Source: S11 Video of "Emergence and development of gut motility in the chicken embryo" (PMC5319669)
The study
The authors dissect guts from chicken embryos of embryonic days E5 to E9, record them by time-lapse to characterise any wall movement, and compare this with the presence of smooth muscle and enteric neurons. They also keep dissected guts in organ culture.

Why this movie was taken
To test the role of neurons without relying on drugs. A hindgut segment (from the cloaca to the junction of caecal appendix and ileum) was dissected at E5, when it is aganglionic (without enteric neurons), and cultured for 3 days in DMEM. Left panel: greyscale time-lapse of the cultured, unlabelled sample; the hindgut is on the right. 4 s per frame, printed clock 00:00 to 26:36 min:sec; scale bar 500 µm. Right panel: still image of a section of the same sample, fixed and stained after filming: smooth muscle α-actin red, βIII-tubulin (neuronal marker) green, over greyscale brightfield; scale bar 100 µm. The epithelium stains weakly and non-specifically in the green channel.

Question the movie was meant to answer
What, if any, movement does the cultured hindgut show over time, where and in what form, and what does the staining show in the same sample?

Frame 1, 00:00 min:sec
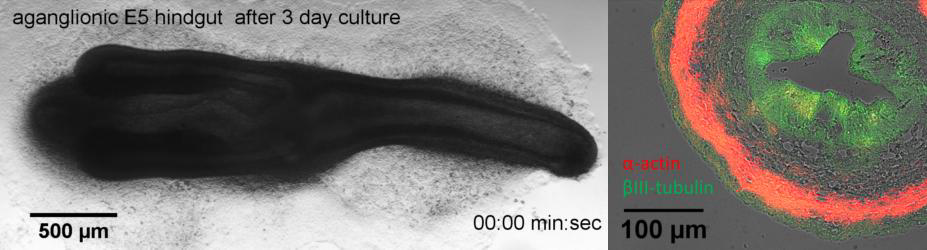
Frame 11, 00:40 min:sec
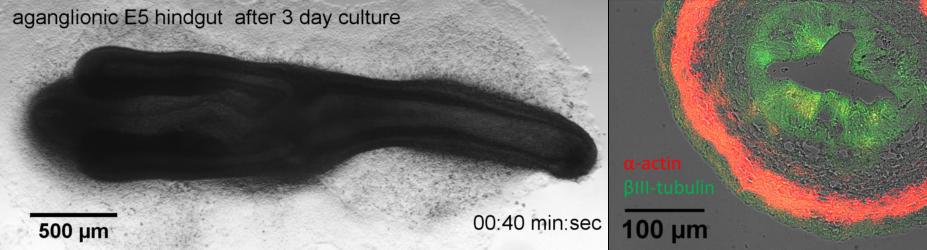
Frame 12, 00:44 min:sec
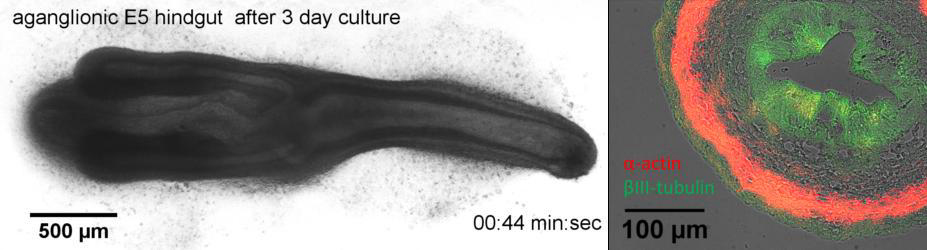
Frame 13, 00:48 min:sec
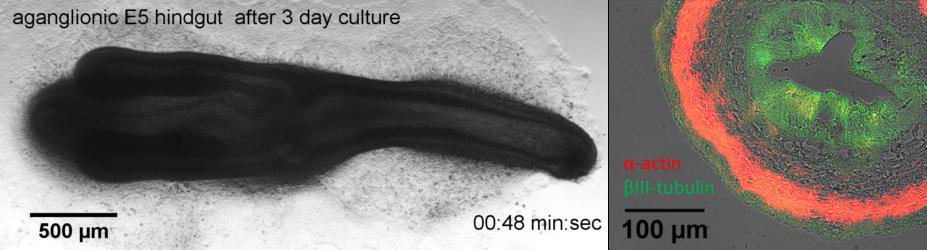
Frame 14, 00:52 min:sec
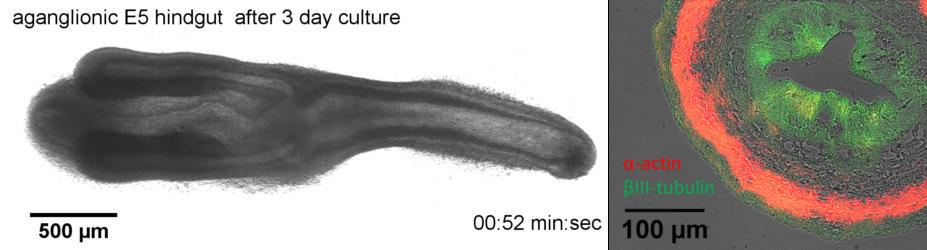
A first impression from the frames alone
A hindgut isolated before neurons arrive makes about 42 ring-like propagating contractions, with no obvious nerve network in the section. Frames, as measured in the notes: opposite walls and the inner layer lines draw together by about 10-25 µm in a tube about 400 µm wide, re-open behind, and narrow ahead toward the cloaca, about every 38 s, without fading over 26:36. The section shows a continuous α-actin ring and no obvious βIII-tubulin ganglia. Knowledge: enteric neurons are usually thought of as coordinating peristalsis, but embryonic chick smooth muscle can make waves without them. Inference: circular muscle that differentiated in culture both fires and conducts, probably by calcium and depolarisation spreading from cell to cell. This is the question the experiment was designed to test, in a sample that needed no nerve-blocking drug.

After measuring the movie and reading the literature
Nerve-free cultured chick hindgut makes regular ring contractions
A piece of chick hindgut, removed before nerve cells reach it and grown for three days, squeezes itself about every 38 seconds (42 times in 27 minutes). This is real in the movie and is exactly what the source paper reports.

Does a gut tube need nerve cells to make travelling squeezes? In this hindgut, taken at E5 before enteric neurons arrive and cultured for three days, it does not, and the source paper says so. What is untested comes first: no drug, ion, gap-junction, KIT or whole-mount test exists for this sample, so the cellular mechanism is open.

The observation holds. Forty contractions fall in frames 21-400, 37.5 s apart, and two more precede them: 42, as the reader said. Both outer walls move inward in 40 of 40 events at x=480-492 and in 38 of 40 at two neighbouring sites, so this is constriction, not sliding. The outer tube narrows by about 10-17 µm, 2-4%, without fading. One correction: waves begin mid-hindgut. The cloacal side follows in 40 of 40 events and the junction side in 35 of 36. The cloacal branch slows from about 42 to 18 µm/s. The paper describes a mid-hindgut origin in native E6-E8 guts.

The same measurement finds no hindgut motion in the E5 movie, although it detects the jejunal beat there, and finds contractions in one hindgut each at E6, E7 and E8, the last with noisy tracking. Together with the paper's statement that E5 hindguts do not move, this fits movement acquired in culture.

The section shows an unbroken actin band over the visible arc, green epithelium and a faint green rim, with no clumps like native E8 neurons. One section is limited evidence; the paper states that four stained samples lacked neurons. That muscle alone fires and conducts is inference: interstitial cells of Cajal may appear between E7 and E9. In mouse embryos, calcium waves need CaV1.2 channels and gap junctions.

The paper reports the finding in full: 4/4 samples, 4.3±1.6%, 21.2±5 mHz, 71±65 µm/s, citing this movie. All seven figures were viewed; none plots this preparation. The finding is not new.

One detail was not found there. Near the cloacal end, long and short waves alternate in 35 of 38 comparisons, against 23 by chance, while the beat upstream is regular. This resembles partial conduction failure, and wave termination is known in small intestine. Against it: one explant, movements of 1-2 px, one inner-width measure without significant alternation and a timing difference that does not fit simple failure. It is a lead, not a result.

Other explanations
1) Drift, focus or whole-field shift: opposite walls converge in 38-40 of 40 events; <2%.
2) Lighting artefact: brightness jumps only at frames 11-18, events run throughout; <1%.
3) Neurons missed by one section: for, a faint green rim outside the ring; against, it is continuous and edge-like, not clumped, and the paper states n=4 stained; whole-mount not done; about 4%.
4) ICC as pacemakers: for, timing, and E15 hindgut organoids of ICC and muscle with about 1% Tuj1+ cells contract in TTX; against, the paper sees hindgut waves at E6, before ICC. No KIT stain; about 40% for some contribution.
5) Caeca or cloaca pulling the tube passively: earliest narrowing is mid-hindgut in 40 of 40 events; about 3%.

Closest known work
Nearest: PMC5319669 (opened), the source itself; same finding, same movie. Left as new: only the alternating reach, and the bidirectional start in this cultured sample, which the paper describes for native guts.
PMC8874353 (opened, passages): neural-crest-ablated E12 chick jejunum still makes waves, with shifted origins. Same: waves without ENS. Differs: older, jejunum.
PMC10245550 (opened, passages): hindgut waves drive cloacal contraction at E12; refractory period judged irrelevant to the one-way coupling; no alternation in passages read.
PMC11458798 (opened, passages): mouse embryonic gut calcium waves start with α-SMA and need CaV1.2 and gap junctions.
PMC12373395 (opened, passages): ICC/muscle organoids from E15 chick hindgut contract in TTX.
PMC7494877 (opened, passages): small intestine, where every few waves terminates at weakly coupled points and amplitude is modulated; closest to the alternating reach, but ICC-driven intestine, not aganglionic embryonic hindgut.

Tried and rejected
Whole-field shift. Caecal-junction origin. Wave reach set by preceding interval (Spearman -0.11, p=0.50). Alternation as a whole-tube effect: lag-1 is positive in outer and inner width at x=440-500. Alternation in E6-E8 hindguts: not evident; E8 tracking noisy, and in E6 the stretch near the caecal junction moved with opposite sign. Neuronal clumps beside the muscle ring: none seen.

